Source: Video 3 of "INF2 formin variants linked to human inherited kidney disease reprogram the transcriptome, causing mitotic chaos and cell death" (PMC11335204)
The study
INF2 is a formin that polymerises actin. Mutations in it cause focal segmental glomerulosclerosis, a kidney disease. The authors express disease-linked INF2 variants in cultured renal epithelial cells, mainly canine MDCK, and in human podocytes, and examine the cells, including how they divide.

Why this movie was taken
It follows the endoplasmic reticulum (ER) and the DNA in a live MDCK cell expressing a pathogenic INF2 around mitosis. The video legend says Cherry-INF2 L76P; the matching figure legend says INF2 R218Q, so the variant is unsure. Green is GFP-sec61, stably expressed, marking ER membranes; white is SiR-DNA, marking DNA. The Cherry channel is not among the labelled colours. Single panel, 21 frames; parts of neighbouring cells are visible. The printed clock runs from 00:00 to 00:40, probably hours:minutes (about 2 min per frame), though units are not printed. Scale bar 5 µm.

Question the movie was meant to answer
How are the ER membranes and the DNA arranged in this cell, and does their arrangement change over time?

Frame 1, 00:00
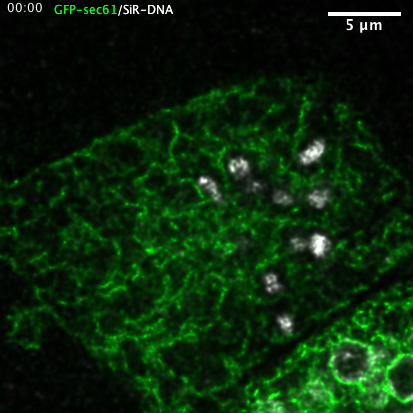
INF2 is a formin that nucleates and elongates actin filaments, and one of its isoforms is anchored to the ER. Disease variants in its inhibitory N-terminal domain are thought to leave it overactive. In a normal epithelial mitosis, the nuclear envelope breaks down and its membranes merge into the ER. The spindle gathers the chromosomes into one plate, the ER is largely kept outside the spindle, and ER membranes then rewrap the separated chromatin. This movie asks whether that order holds in a cell with pathogenic INF2, using sec61 for ER membranes and SiR-DNA for chromatin.

The central cell appears to be in an open mitotic state: its DNA is compacted into roughly nine clumps, each about 1–2 µm, and none has a continuous sec61 rim. The clumps are scattered in a loose arc rather than aligned on a plate, and ER strands run among them, with no obvious ER-free spindle region. The cell is also spread rather than rounded. This could be a disorganised prometaphase or a failed mitosis; one optical section cannot exclude links out of focus. The neighbour is in interphase, with sec61 outlining closed envelopes, one only about 3 µm across, perhaps a micronucleus.

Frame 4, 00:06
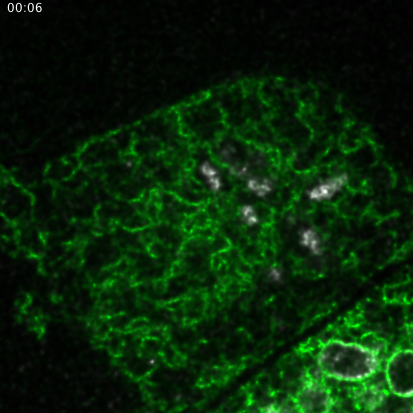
The chromatin is still mobile and condensed, but the cell makes no progress toward a single plate or toward two separated sets. Individual SiR-DNA clumps jostle and turn over the six minutes, in different directions, with most moving less than 1 µm overall and one nearly 2 µm. The clump nearest the neighbouring cell fades away and another sharpens nearer the cell centre, which fits chromosomes passing through the optical section better than DNA being lost or made. Near the far edge, one clump disappears as a longer one, almost 3 µm, becomes prominent beside it; they may have met, or simply changed plane. Such movements could reflect microtubules pulling on chromosomes without a coherent bipolar spindle, though no microtubules are labelled.

The ER keeps remodelling its strands between the clumps but stays thin right beside them, where sec61 is only about half as dense as a micrometre away. It forms no closed rim around any clump, so envelope reassembly is not evident. The neighbour's small nucleus, by contrast, keeps a continuous envelope even as its outline becomes oval.

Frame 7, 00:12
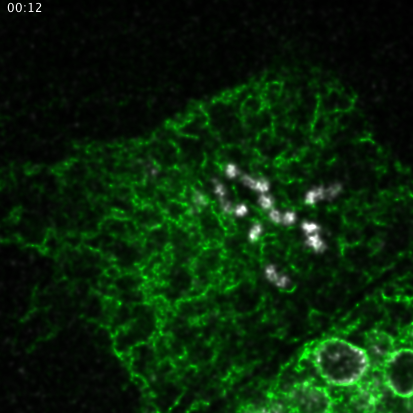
The cell starts to draw its condensed chromatin together and to line it up locally, though still not into one metaphase plate. Several separate SiR-DNA clumps first sit in a ring about 3 µm across around an ER-poor space, and two minutes later a nearly continuous beaded row, about 5 µm long, runs obliquely through the group. Other clumps stay off this row on both sides; at 00:10 the two longest of them point toward the middle of the group like spokes. This is probably chromosomes being pulled into short, differently oriented plates, as in cells with multipolar spindles, which pathogenic INF2 is reported to cause in renal epithelial cells by fragmenting centrosomes (PMC11589041). A single disordered spindle passing through the optical section could look similar. More chromatin is visible than at 00:06, most simply because it has moved into focus.

The ER is densest in the cytoplasm to one side, but between the clumps it is about 70% as dense as there, the same as at 00:00, so no cleared spindle zone has formed. Only the immediate surroundings of the clumps are depleted, and by 00:12 sec61 is coming closer to several of them. It forms no closed rims, and I see no sign of anaphase separation.

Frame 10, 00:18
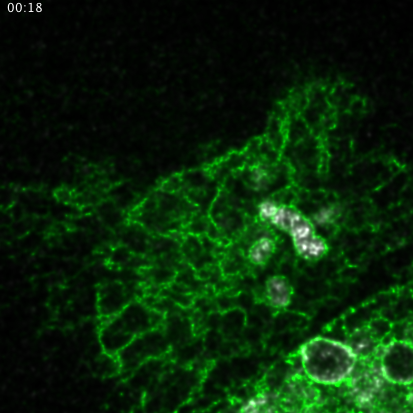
The cell is now leaving mitosis: it gathers the chromatin in this plane only partly, and ER membranes rebuild nuclear envelopes around it piece by piece. The SiR-DNA group tightens from a root-mean-square radius of about 3 µm at 00:12 to under 2 µm at 00:16. At 00:14 sec61 still draws no clear rims, but it is no longer depleted beside the clumps; by 00:16 it is concentrated around every one in view, and by 00:18 several rims look nearly continuous. The chromatin row has closed up into one lobed body about 5 µm long with a shared rim, while at least two outlying clumps each have their own, so the cell is making an irregular nucleus plus micronuclei. SiR-DNA is also broader and more textured within the rims, consistent with early decondensation.

Falling Cdk1 activity probably allows this wrapping, as in normal mitotic exit; membranes enclose whatever chromatin lies together, so separated chromosomes get separate envelopes. The row at 00:12, which I read as short plates, may already have been post-anaphase chromatin. Multipolar segregation and exit without segregation both remain possible.

The free margin draws inward by about 3–4 µm, probably through cortical contraction, and leaves one ER-filled lobe protruding with an indentation beside it. The lobe could be a bleb or the start of an abortive furrow, but nothing cuts across the cell.

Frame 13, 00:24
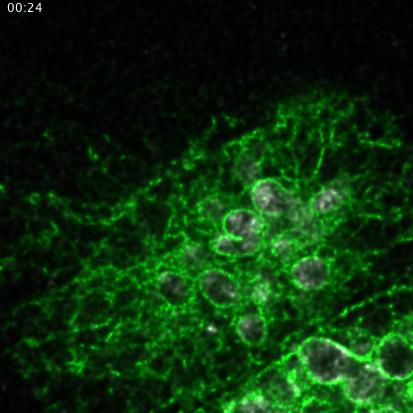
The cell is completing mitotic exit by packaging its chromatin into many small nuclei. Sec61 now forms smooth, nearly closed envelopes around at least seven bodies, mostly about 2 µm across, with fainter ones probably out of focus. Their SiR-DNA is dimmer and more dispersed than in the clumps at 00:18, as expected if chromatin decondenses and newly sealed nuclei import protein and swell; one outlying micronucleus had already widened from about 1.4 to 2 µm between 00:16 and 00:20.

The lobed body no longer dominates, so my "irregular nucleus plus micronuclei" now looks better described as multimicronucleation. Most newly visible nuclei probably entered the optical section around 00:22–00:24, when the neighbour's interphase nuclei also change profile, so their appearance does not show one nucleus splitting. One nucleus keeps a deep sec61 fold between two connected lobes, probably where adjoining chromosome groups were wrapped together incompletely.

ER strands now fill the space between the nuclei, which earlier held less ER than the cytoplasm to one side and now holds more. This is consistent with a dismantled spindle, though the changing section contributes. A small compact DNA spot lacks a resolved rim; it may be a chromosome fragment, but similar specks flashed up away from the chromatin at 00:06 and 00:08, before any envelope formed, so a stray dye particle is as likely. I see no cleavage furrow.

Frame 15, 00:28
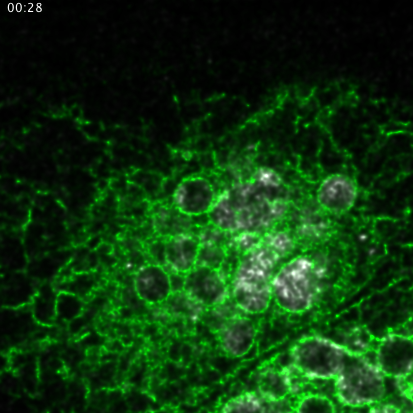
The cell is entering early interphase as one cytoplasm holding many separate nuclei. Sec61 encloses about ten bodies by 00:26, including two small ones newly resolved at the centre, and several stay round and distinct at 00:28, now packed closely together. Some have widened slightly with dim, dispersed SiR-DNA, consistent with nuclear import and further decondensation.

The fold seen at 00:24 is gone by 00:26: the upper lobe has a nearly complete rim and the lower one has faded. That lobed nucleus may therefore have been two abutting nuclei.

Near the neighbouring cell, a nucleus about 3 µm long shows bright, threadlike chromatin, while a broader central area mixes SiR-DNA with speckled sec61 and lacks a clear rim. These are probably grazing sections through crowded nuclei; fusion is possible but not shown. Peripheral ER tubules now reach farther outward on one side, suggesting post-mitotic respreading, still without a furrow. The neighbour's several closed or lobed envelopes hint at a similar past division failure.

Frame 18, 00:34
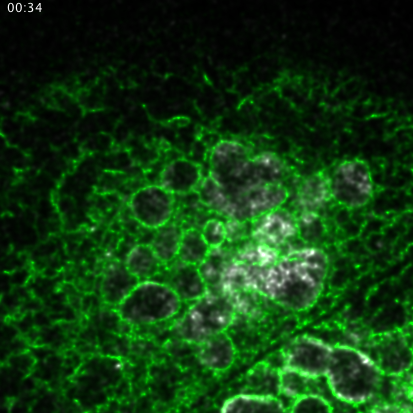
The cell is settling into interphase as a multinucleated cell, its separate nuclei swelling and decondensing inside stable envelopes. Sec61 now outlines roughly fifteen nuclei or nuclear lobes, from about 1 to 5 µm across. The nucleus next to the neighbouring cell widens most clearly between 00:28 and 00:30, from about 3.1 to 3.7 µm, and its threadlike chromatin becomes a granular network around a DNA-poor region. Continued nuclear import probably drives this, though a deeper optical section would also widen the profile. The DNA-poor region could be a reforming nucleolus.

The central area that lacked a clear rim at 00:28 shows a lobed outline by 00:30 and resolves by 00:32–00:34 into one large lobed nucleus, about 5 µm across, with an almost continuous envelope, supporting a grazing section earlier. Its lobes probably formed where neighbouring chromosome groups were wrapped together. By 00:34 the nucleus near the neighbour has no clear rim on the side facing the adjoining chromatin, where one was visible at 00:30; overlap or fusion could explain this.

ER tubules extend further toward the free margin, consistent with respreading, and still no furrow or partition divides the cytoplasm.

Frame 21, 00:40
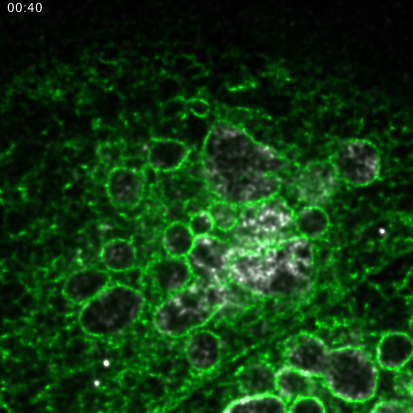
The cell ends the movie in interphase as a single cytoplasm with many nuclei, which are now moving apart and smoothing. Nuclei on the side away from the neighbour shift outward by about 2 µm in six minutes, while the neighbour's nuclei move no more than 0.5 µm, so this is not stage drift. Respreading cytoplasm or microtubule motors probably carry them.

The large lobed nucleus loses its deep notch and an internal sec61 fold between 00:34 and 00:40. Swelling by nuclear import has probably pulled its slack envelope flat; partial fusion of lobes is less certain. The elongated nucleus near the cell boundary gains a clearer rim, as do two smaller ones beside the central mass. Chromatin there stays brighter and coarser than in the peripheral nuclei, so decondensation appears uneven, though overlapping nuclei would add to the brightness.

Over 40 minutes, chromatin that had drawn together only partly was wrapped piece by piece, and no metaphase plate, two-set anaphase or completed furrow was seen. In the companion recording of a cell with wild-type INF2, by contrast, chromosomes formed one plate and split into two sets within about 24 minutes. This fits multipolar or failed mitosis here, but without a spindle marker or matched ER control, INF2's role is inferred.

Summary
ER membranes normally leave the chromosomes during mitosis, then rewrap them as nuclear envelopes once the chromosomes are in two compact sets. This MDCK cell carried out the rewrapping without visibly making those sets. At 00:00 its condensed chromatin lay in scattered clumps with no sec61 rims. ER ran between them at about 70% of its density in the neighbouring cytoplasm, so no cleared spindle zone was seen, although ER was thin right beside each clump. By 00:12 many clumps formed an oblique row about 5 µm long with others off it, probably reflecting a disordered or multipolar spindle. From 00:12 to 00:18 the chromatin in view drew together, the free margin pulled in by 3–4 µm around a protruding lobe, and sec61 went from depleted to concentrated around the clumps; rims were partial at 00:16. By 00:24 sec61 enclosed at least seven small nuclei, whose DNA had begun to disperse. Mitotic exit therefore proceeded, probably as Cdk1 activity fell, while chromatin was still in separate pieces. From 00:28 to 00:40 nuclei widened, smoothed and spread apart, and the ER extended outward. No furrow cut the cell, so it ended as one cytoplasm with roughly fifteen or more nuclei or lobes. In other renal epithelial cells, pathogenic INF2 is reported to fragment centrosomes, build multipolar spindles and let ER enclose scattered chromosomes as micronuclei (PMC11589041). That is a plausible cause here but was not observed.

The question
The movie answers the question clearly for arrangement in this optical section, but only partly for mechanism. ER and DNA do change arrangement: unwrapped, scattered clumps among ER strands (00:00) become a partial row with other groups beside it (00:12), then chromatin enclosed in separate sec61 envelopes (00:16–00:24), then many decondensed nuclei of unequal size (00:28–00:40). I saw no single plate, two-set anaphase or completed furrow. Exact nuclear number, links between lobes and possible fusion remain unsettled in one plane, and the section itself probably shifted around 00:22–00:24. A companion cell with wild-type INF2 formed one plate and divided in two, while one companion cell with pathogenic INF2 still managed to furrow, so failure is not inevitable. With one cell, no matched control, no spindle marker and an uncertain variant, the movie cannot show that INF2 caused this.

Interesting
1. Sec61 switches from depleted to concentrated around separate clumps within about 6 minutes (00:10–00:16), and at 00:14 clumps about 7 µm apart are at the same stage. This suggests a shared cytoplasmic exit signal, independent of chromosome position. Moderately sure; focus changes blur the timing. Test with volumetric imaging of sec61, a lamin or nuclear-pore marker and a Cdk1 sensor.

2. At 00:40 central chromatin is brighter and coarser than in peripheral nuclei. Import or envelope quality may differ between nuclei, affecting replication or DNA damage. Modest confidence, because overlapping nuclei add brightness. Test with an NLS import reporter, nuclear-pore and lamin B staining, EdU and γH2AX.

3. Compact DNA spots, under 0.5 µm wide and without resolved rims, lie away from the nuclei (00:24, 00:28, three at 00:40), while a sec61 ring about 1 µm wide near the margin looks DNA-free (00:40). Similar spots flash up at 00:06 and 00:08, before any envelope forms, which weakens the idea that they are chromosome fragments left by this exit; dye aggregates or contaminating microbes are alternatives. The ring could be ER around another organelle. Low confidence. Test with a histone marker, centromere probes, cGAS, mycoplasma testing and correlative electron microscopy.

